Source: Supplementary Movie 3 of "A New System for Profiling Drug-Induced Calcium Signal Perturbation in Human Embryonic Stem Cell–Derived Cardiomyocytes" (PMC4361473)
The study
The authors culture Cytiva cells, cardiomyocytes derived from the human embryonic stem cell line H7 and supplied as a mixture of about half cardiomyocytes and half other cells. They film calcium signals in them and develop an analysis of the amplitude and timing of these signals, for use in testing drugs.

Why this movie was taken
It belongs to the basic description of the cells at different ages in culture; Movies 1, 2 and 3 show days 3, 4 and 7 after seeding, same batch. This one is day 7; no drug is mentioned for it. Left: the calcium dye fluo-4 (green, brighter when calcium rises), by confocal microscopy at 37 °C, 63× objective. Right: what appears to be the transmitted-light view of the same field. The methods give one image every 100 ms; the printed clock runs from 09:48:06 to 09:48:37, about 31 s. No scale bar; the methods give an imaged region of 0.021 mm².

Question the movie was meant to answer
What do calcium and cell movement do over time in these cells at day 7, and how does the activity of different cells in the field compare?

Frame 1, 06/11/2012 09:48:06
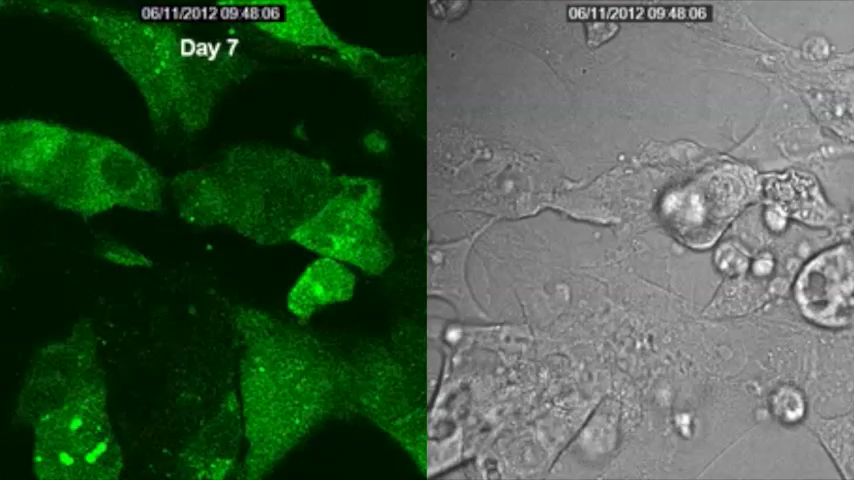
The field holds single, spread cells and small contact groups from a culture that is roughly half human stem cell-derived cardiomyocytes and half other cells, so which of these cells can beat is not yet known. In cardiomyocytes generally, an action potential opens L-type calcium channels, the entering calcium triggers more release from the sarcoplasmic reticulum through ryanodine receptors, and troponin C turns that rise into contraction. SERCA and the sodium-calcium exchanger then clear the calcium. Young stem cell-derived myocytes often fire spontaneously, and gap junctions can synchronise touching cells. The movie tests whether day 7 cells do this, whether they move with each rise, and whether neighbours share a rhythm.

The large cell at the left has a dark nucleus inside brighter, uneven cytoplasm, a pattern that fits calcium just released in the cytoplasm and not yet in the nucleus, though one frame cannot separate this from uneven dye loading. Its neighbour across a narrow dark gap is dimmer throughout. A small compact cell and a few intense spots in a lower cell are brightest; the spots are probably dye held in organelles. Dye loading and cell thickness also set brightness, so these differences cannot yet be read as calcium differences; changes within each cell will tell.

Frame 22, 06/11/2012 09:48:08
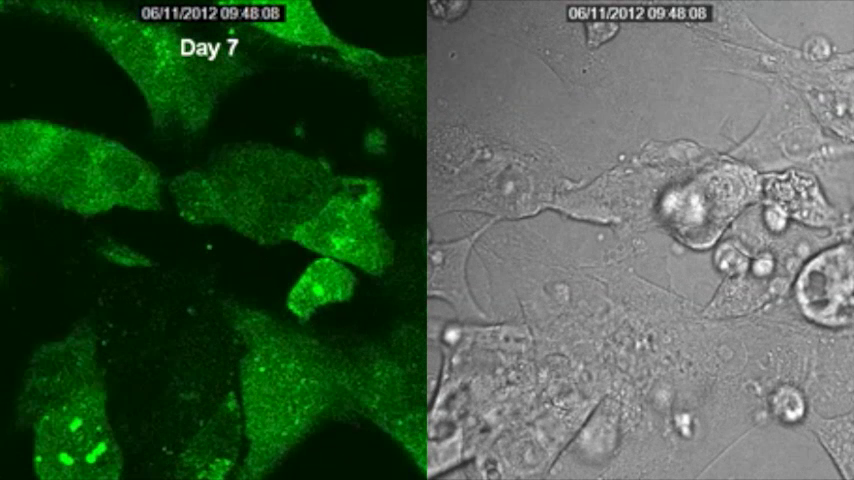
The large left cell, its neighbour across the gap, and the bright cell touching that neighbour run through a full calcium transient and start another about 1.5 s later. The opening frame had caught the start of a rise. Fluo-4 spread evenly through the left cell within about 0.1 s, faded over roughly a second to a much dimmer state, then jumped back from one image to the next. A fast rise and slow fall fit triggered sarcoplasmic reticulum release followed by SERCA and exchanger clearance.

The left cell's nucleus is again dimmer than the cytoplasm, having filled in during the last transient, as expected if calcium enters through nuclear pores with a delay. The upper cell also cycles but is only partly risen when the others are bright. The compact cell stays bright and the lower right cell changes little, so these may be non-myocytes.

Shared timing suggests electrical coupling, though gap junctions are not shown. Small shifts within the middle cell hint at contraction.

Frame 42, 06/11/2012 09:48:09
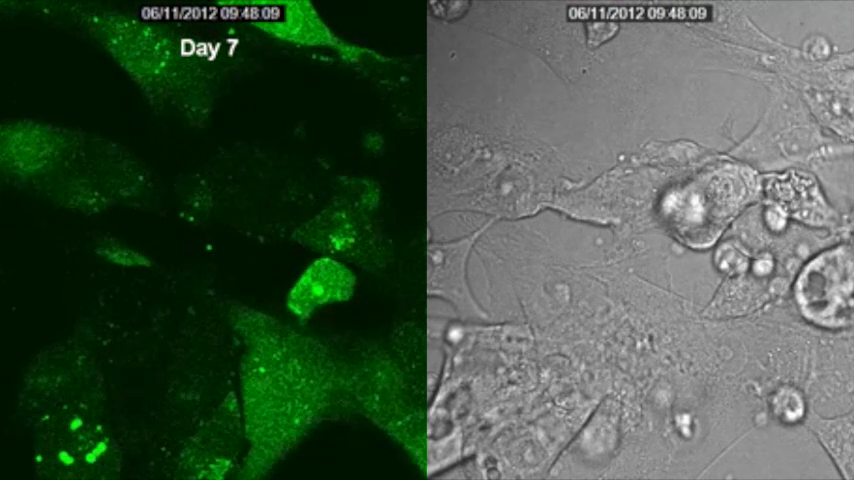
The coupled-looking cells complete their transient and return to low cytosolic calcium, which fits clearance by SERCA and the exchanger outlasting a brief release. The left cell first becomes evenly bright as calcium fills its nucleus, then fades over about a second. Its nucleus briefly stands slightly above the surrounding cytoplasm on the way down, as delayed exchange through nuclear pores would produce. The far end of that cell keeps a rounded bright patch longest, perhaps because it is thicker or contains another nucleus.

The upper cell peaks slightly later and stays bright longer, which could mean slower spread or clearance of calcium. The lower left cell also dims, so it joins the rhythm, while its intense spots persist, supporting organelle-held dye. A dim cell at the far edge, beyond the right-hand cell, rises and falls with them too, so more cells beat than the brightest ones suggest. The compact and lower right cells show no transient, strengthening the case that they are non-myocytes or quiescent.

A bright punctum below the middle cell disappears near peak calcium and returns as calcium falls, suggesting contraction shifts it out of focus and relaxation restores it.

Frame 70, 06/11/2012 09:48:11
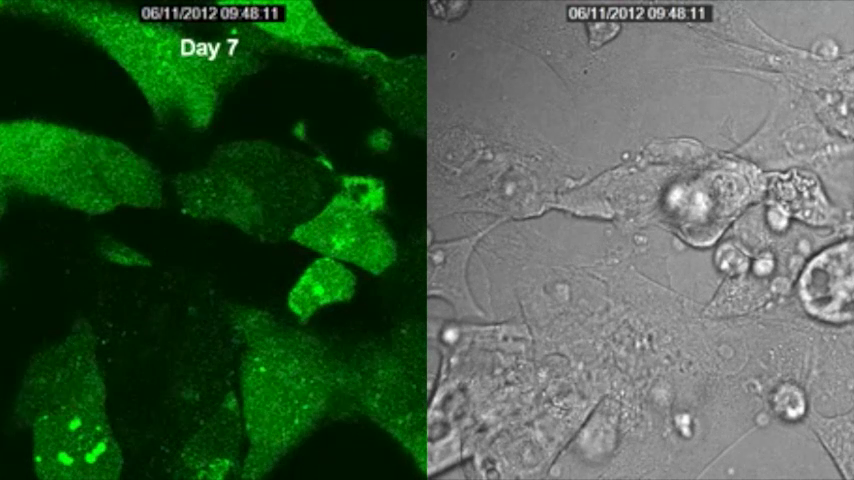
The coupled-looking cells complete another transient and fire again on about the same 1.5-second rhythm, as expected if a regular electrical trigger repeatedly releases stored calcium. In the first image of the new rise, the left, middle and right-hand cells have begun to brighten while the upper cell and the dim cell beyond it are still at rest. Both quiet cells lie on the side of the field where each confocal image appears to start, with its lines recorded over about 0.1 s, so this order does not show that they are activated later. One image later the upper cell is climbing.

The left cell's nucleus first appears as a dark disc in bright cytoplasm, then fills within an image or two. A rounded patch in its far end lags in both directions, barely changing early in the rise and fading slowly afterwards, while the cytoplasm around it follows the rest of the cell. Thickness alone would not change timing, so a second nucleus or an overlapping cell is more likely.

The punctum is still visible as calcium starts to rise, vanishes near the peak and returns during decay. In transmitted light the middle cell and the bodies attached to it are displaced. Movement following calcium fits contraction through troponin. The compact and lower right cells show no transient.

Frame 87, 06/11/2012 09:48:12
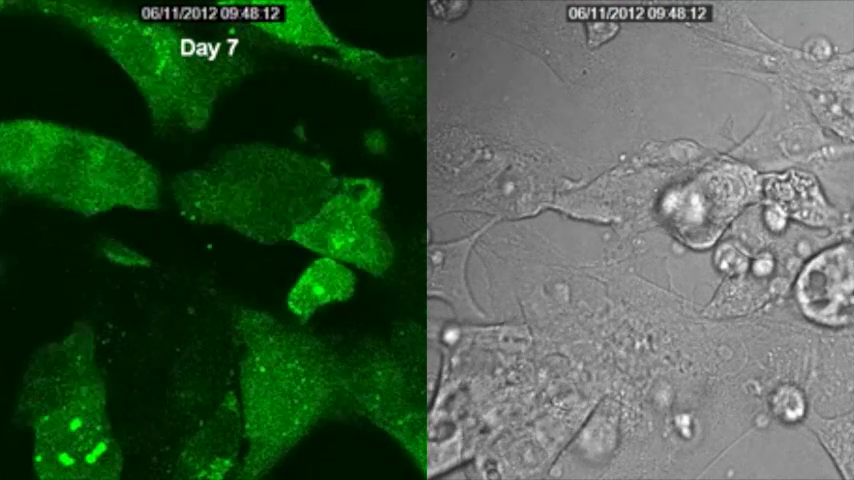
The beating cells relax, clear their calcium and fire again, keeping the roughly 1.5-second rhythm expected of regular spontaneous triggering. The left, middle and right-hand cells lose most of their fluo-4 signal quickly, then fade slowly, consistent with SERCA and exchanger removal slowing as free calcium falls. All three then brighten together, with the lower left cell joining them. This time the upper cell is already about halfway up in the same image, so it is not waiting for a much later trigger; its tip trails its body.

The left cell's nucleus again stays slightly above its cytoplasm during decay. Its far end persists as a rounded bright patch until the next rise. That shape suits a second nucleus, though an overlapping cell remains possible.

The punctum returns well before the next release, and the middle cell and its attached bodies move back in transmitted light. Both still look almost relaxed as calcium rises, so release precedes shortening there, as excitation-contraction coupling predicts. Movement is not confined to them: the lower left group and a large vacuolated body at the field's far edge shift at least as much with each beat. The compact and lower right cells show no transient.

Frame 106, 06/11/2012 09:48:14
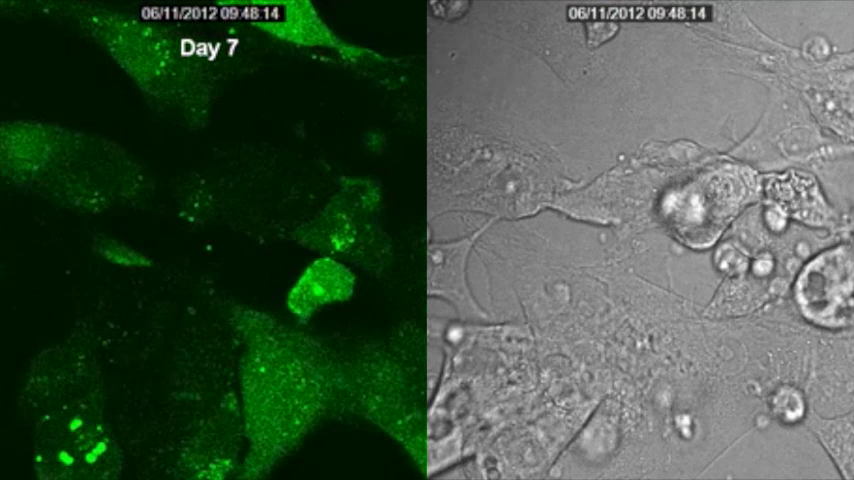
The beating cells finish one more transient and reach a low-calcium rest without yet firing again. Each clears calcium at its own pace. The middle cell is already past its peak while the upper cell is still filling toward its tip. The right-hand and left cells fade next, and the upper cell and the rounded patch in the left cell's far end fade last. A shared trigger with different decay times suggests the cells differ in SERCA or exchanger capacity, in calcium and dye buffering, or in how much slowly exchanging nucleus lies in the imaged plane.

The punctum vanishes near the peak and is back while the left cell's far end remains bright, so local relaxation does not wait for that region to clear.

The small spindle below the left cell does not cycle. The compact cell looks slightly fuller, by a few per cent, while its neighbours' calcium is high and they are contracted. Because it touches beating cells, being passively carried through the focal plane is likelier than a calcium rhythm of its own, though not proven.

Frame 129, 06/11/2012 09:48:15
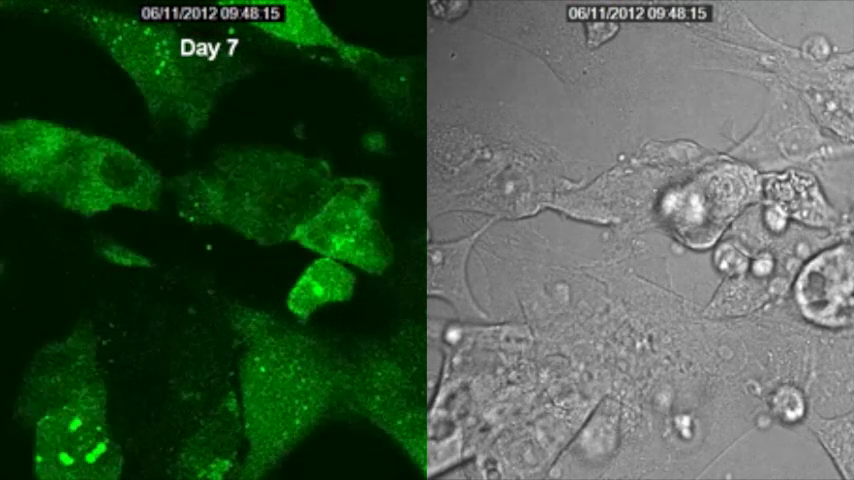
The beating cells complete another cycle and catch a new calcium release at its onset. Seven rises now fall within about 9 s, an interval of roughly 1.5 s or near 40 beats per minute.

The left, middle, right-hand and lower left cells have brightened from near their resting level, while the upper cell remains low. One beat earlier it was already half risen in the matching image. Such a changing gap fits where the trigger falls within the roughly 0.1 s taken to record each image better than a weak or long electrical path to the upper cell, and a true delay shorter than this cannot be excluded.

The left cell shows two distinct delays: its nucleus is a sharp dark disc against newly calcium-rich cytoplasm, and a rounded patch in its far end has barely risen while the cytoplasm beside it is already at its peak. That patch, the last part to clear, no longer stands out because its surroundings have caught up. Slow nuclear exchange explains the first delay and may explain the second.

The punctum disappears with the previous transient, returns during its decay and is still visible at this new rise, again placing release before shortening. The small spindle stays quiet.

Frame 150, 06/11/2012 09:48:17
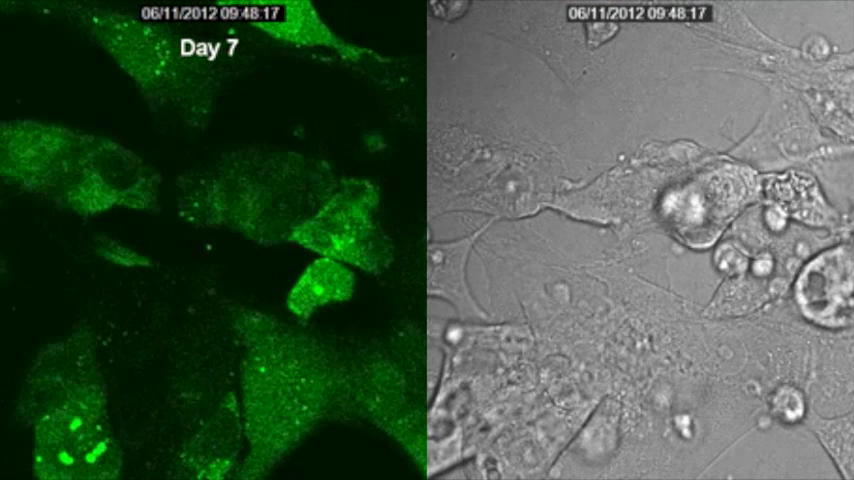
The beating cells complete one more full cycle and release calcium again, holding the roughly 1.5-second rhythm. This new release is caught early, before calcium has evened out. In the left cell, fluo-4 rises most in the cytoplasm beside and below the nucleus and in a thin rim around it, while the nucleus itself has not risen at all. Release sites may be dense there, but that side of the cell is also recorded slightly later within the image, which would favour it when the trigger arrives mid-image; the empty nucleus, at the same level in the field as bright cytoplasm, is the firmer sign of delayed entry. The right-hand and middle cells are rising too, and the upper cell, recorded earlier in the image, has not.

During the preceding peak, the vacuolated body attached to the right-hand cell brightens and shows more of its structure, and a small fragment appears beside the middle cell. Both fade as calcium falls, while the punctum does the reverse. Structures entering and leaving the focal plane together, with the middle cell's bodies shifted in transmitted light, fit contraction pulling on this cluster. Calcium inside the vacuolated body may also rise, so its brightness alone cannot establish its own transient.

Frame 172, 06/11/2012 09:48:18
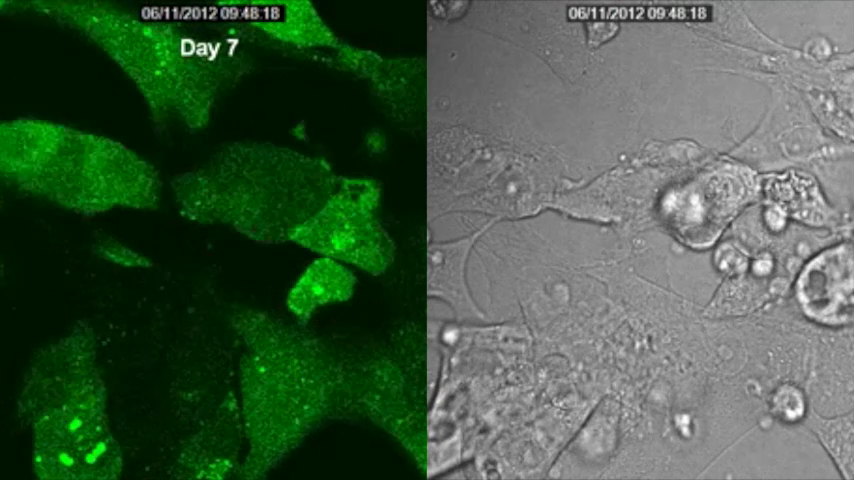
The beating cells finish another transient, return to rest and fire again, keeping the roughly 1.5-second rhythm. This time the new beat is caught later in its rise, after calcium has spread. The left cell's nucleus, a dark disc at the previous onset, is now mostly filled, and the upper cell is already well up but not yet at its peak level, so it misses no beats.

During the fall, the middle cell clears first, while the upper cell and the left cell's far end hold calcium longest. In the new rise, the far end and the cytoplasm beside the nucleus stand out as two bright regions separated by a dimmer band. Within the far end, the rounded patch that clears slowly is only half risen while its surroundings are at peak. Lagging in both directions is what the known nucleus does, which favours a second nucleus, in this cell or one overlapping it.

The punctum returns only late in the decay and is largely gone again now, while the fragment beside the middle cell reappears, so shortening is probably under way by the time the nucleus fills. The spindle stays quiet. The lower right cell has no transients but has lost roughly 15% of its fluo-4 signal since the start, a slow fade not shared by the beating cells.

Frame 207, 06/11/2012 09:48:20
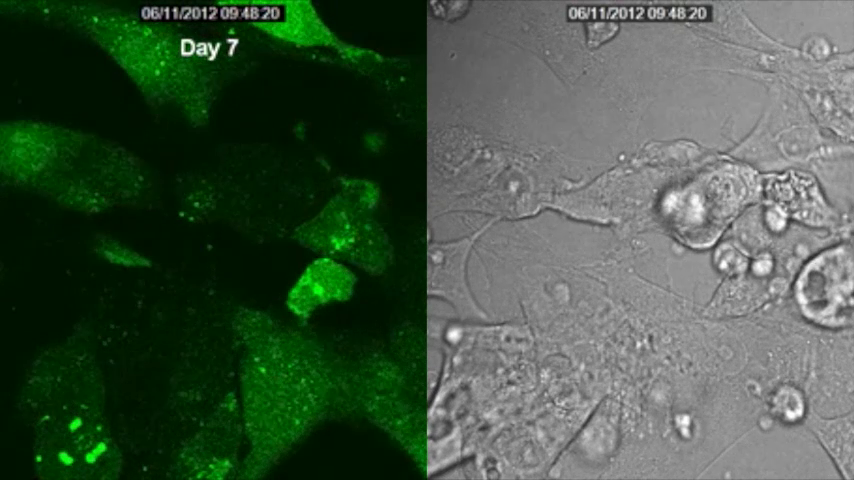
The beating cells finish one transient, fire again after about 1.5 s and are now well into clearance, so the spontaneous trigger remains regular. The left, middle, right-hand and lower left cells rise within a few frames. The middle cell is already dimming while the upper cell is still climbing and the rounded patch in the left cell's far end is filling.

In the left cell, cytoplasm beside the nucleus brightens early, then evens out with its surroundings. That zone later darkens sooner than the nucleus and far end, which suggests local release and uptake machinery with slower diffusional exchange on either side. The nucleus stands out above its surroundings as a disc only during decay.

The punctum fades during the rise and only faintly returns now. The compact cell again looks slightly fuller while its neighbours are contracted, supporting passive movement with each beat. The spindle does not cycle. The lower right cell continues its slow loss of fluo-4 signal, now about a fifth below its starting level. A slow fall in resting calcium, dye loss or a small focus change could each cause it.

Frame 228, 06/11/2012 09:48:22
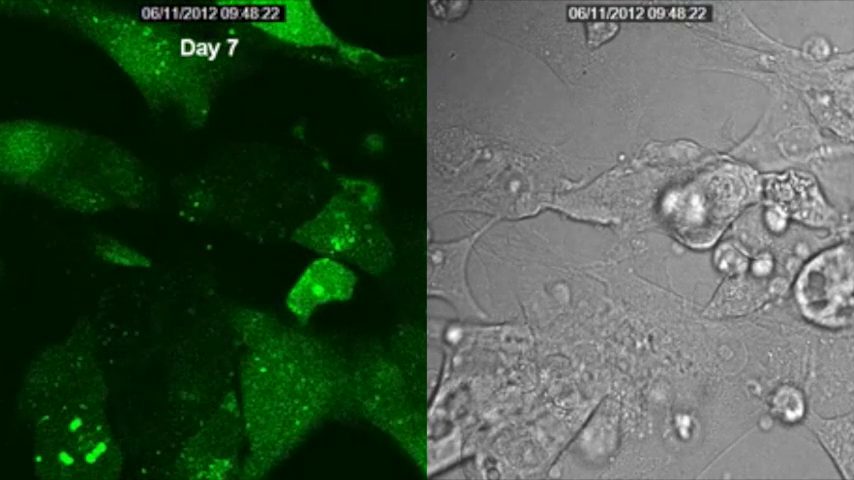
The beating cells complete one more spontaneous beat on the same rhythm: calcium clears to its lowest level, the next release rises and peaks within one clock second, and the cells are now near rest again. The left cell repeats its sequence of bright cytoplasm beside a dark nucleus, then even fluo-4, then a fading cell with nucleus and far end left brighter. The upper cell again peaks late and dims last.

The middle cell peaks first and dims while the left and right-hand cells stay bright. Its internal spots rearrange as it dims, and the punctum below, visible early in the rise, vanishes then. Contraction has probably moved the middle cell relative to the focal plane, so what I called fast clearance by SERCA or the exchanger may be partly movement, since fluo-4 intensity cannot separate the two.

The compact cell's round inner body, probably its nucleus, sharpens as neighbours relax, again suggesting passive pulling. The spindle and lower right cells stay quiet.

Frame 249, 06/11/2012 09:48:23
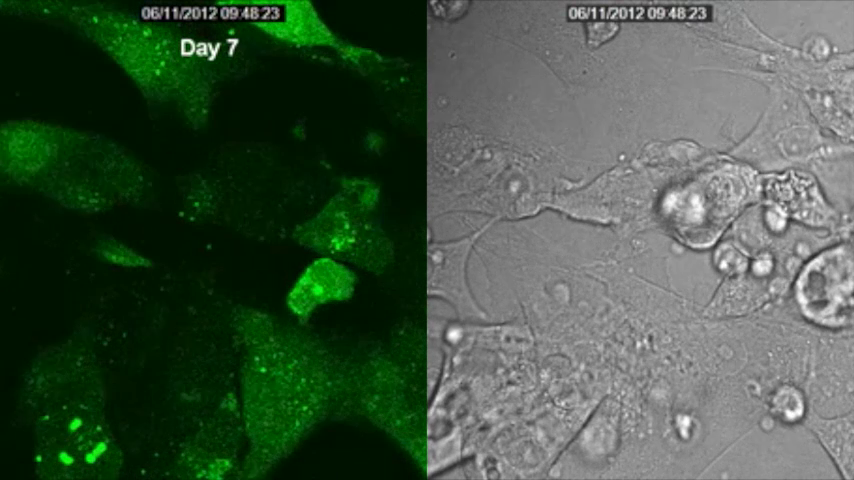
The beating cells rest briefly, fire once more and clear most of their calcium again, with no obvious weakening compared with earlier beats. Late in the rest, about 0.4 s before the beat, a small area along the left cell's lower margin brightens by itself and fades, as a spontaneous local release from the sarcoplasmic reticulum would. It dies out before the whole-cell rise. The upper cell's body rises in the same image as the left, middle and right-hand cells, while its tip fills only as the middle cell is already dimming.

The middle cell now gives a clearer sign of its own contraction: its cluster of internal spots rearranges while calcium is high, then returns to nearly the same pattern as calcium falls. The punctum below is lost and faintly regained with them. This reversible shift fits shortening and elastic recoil, so its apparent early dimming remains partly ambiguous.

During decay the left cell shows two rounded brighter bodies, but the far one outlasts the other. Two nuclei in one cytoplasm should probably clear more alike, so the nucleus of an overlapping, slower-clearing cell stays a serious alternative to a second nucleus in this cell. The spindle still does not cycle.

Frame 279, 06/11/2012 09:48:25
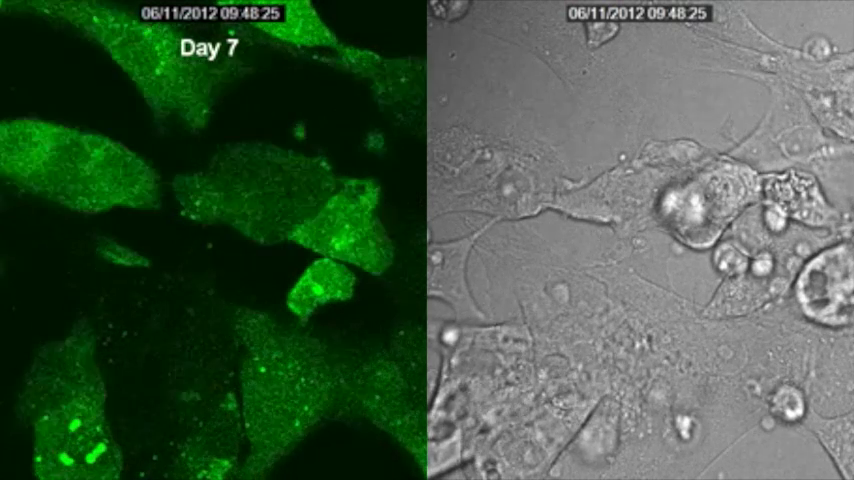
The beating cells complete another spontaneous beat on the same roughly 1.5-second rhythm, rest with low cytosolic calcium, and are now early in the next release. Just before that release the middle cell brightens alone in one rounded area, about 0.1-0.2 s ahead of everything else. In sinoatrial pacemaker cells, such local releases through ryanodine receptors drive the exchanger and speed the next action potential [PMC3695077]; whether this one helps trigger the beat is not tested here, and most beats start without one. Left, middle, right-hand and lower left cells have then risen while the upper cell's tip is still dim. In the left cell, cytoplasm beside the nucleus leads once more.

In the completed beat, most of the middle cell dims just after its peak, but an oval zone stays brighter. Because that zone rises with the rest and holds a plateau like its neighbours, it does not behave like a slowly filling nucleus. It probably keeps truer calcium timing while contraction carries other parts out of focus.

The punctum fades during the rise, stays missing after the middle cell has largely dimmed, and returns once calcium is near rest. Mechanical relaxation therefore probably trails calcium removal, as expected while crossbridges detach and the cell recoils. The spindle and lower right cells still do not cycle.

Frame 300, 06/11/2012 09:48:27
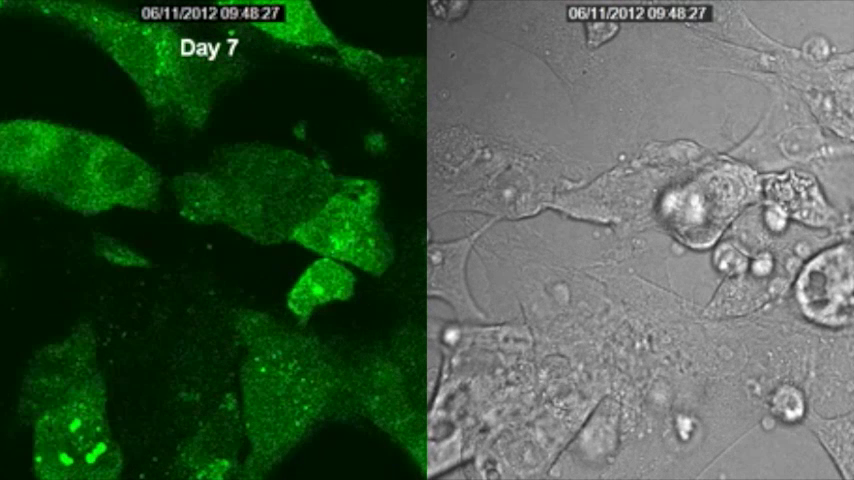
The beating cells complete another beat at the same roughly 1.5-second interval and are early in the next release, with no visible loss of strength. During the finished beat, the middle cell had already dimmed and its internal spots had shifted while the left cell and the upper cell's tip were near peak. The spots and the punctum below then returned as calcium reached rest. At this new onset the cells sit almost where they did at the last one in transmitted light, as expected if each contraction fully recoils.

The new release marks the left cell's nucleus clearly, as a dark disc ringed by calcium-rich cytoplasm. The far end is bright again already, but unevenly: the cytoplasm beside its rounded patch is at peak, while the patch has made only about a third of its rise from an already raised resting level. It therefore lags the rise as well as clearing last, as a second nucleus would, in this cell or one overlapping it.

The upper cell brightens first along an inner streak beside a rounded zone that stays almost flat, probably its own nucleus, while its tip is still dim. Part of its apparent lag is therefore slow filling of that zone and the tip. The spindle still does not cycle.

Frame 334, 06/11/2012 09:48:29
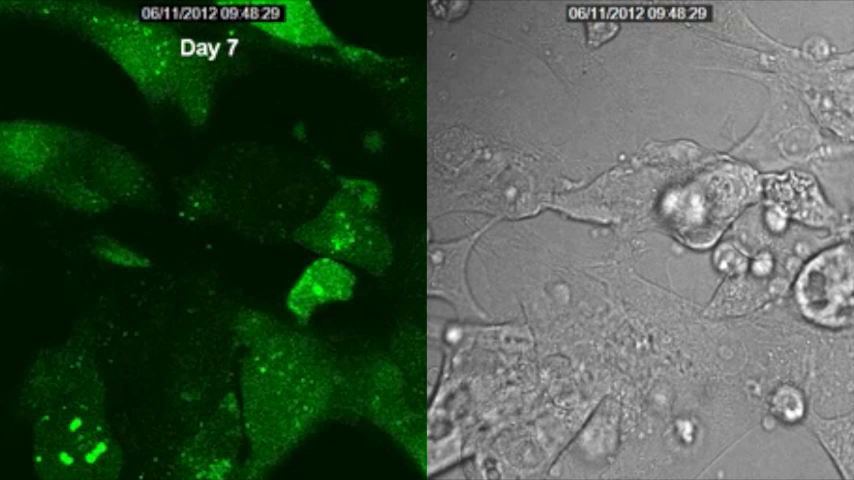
The beating cells clear the release seen starting in the last frame, rest briefly, fire again and are nearly back to low calcium, so the roughly 1.5-second spontaneous rhythm holds without visible weakening. The rise takes only a few frames and the fall most of a second, as expected for a release burst followed by slower pumping and exchange.

The left cell's nucleus again reverses contrast: darker than its cytoplasm at onset, slightly brighter during decay. The rounded patch in the far end has the same two delays but starts from a higher resting level, so it never looks as dark at onset: cytoplasm around it rises at once, the patch takes about half a second to peak, and it clears last. That keeps a second nucleus, or the nucleus of an overlapping cell, the simplest reading.

The middle cell dims, its internal spots shift and the punctum disappears while the upper cell reaches its late peak. The spots are now back and the punctum is faintly returning, consistent with recoil after contraction. The spindle stays quiet.

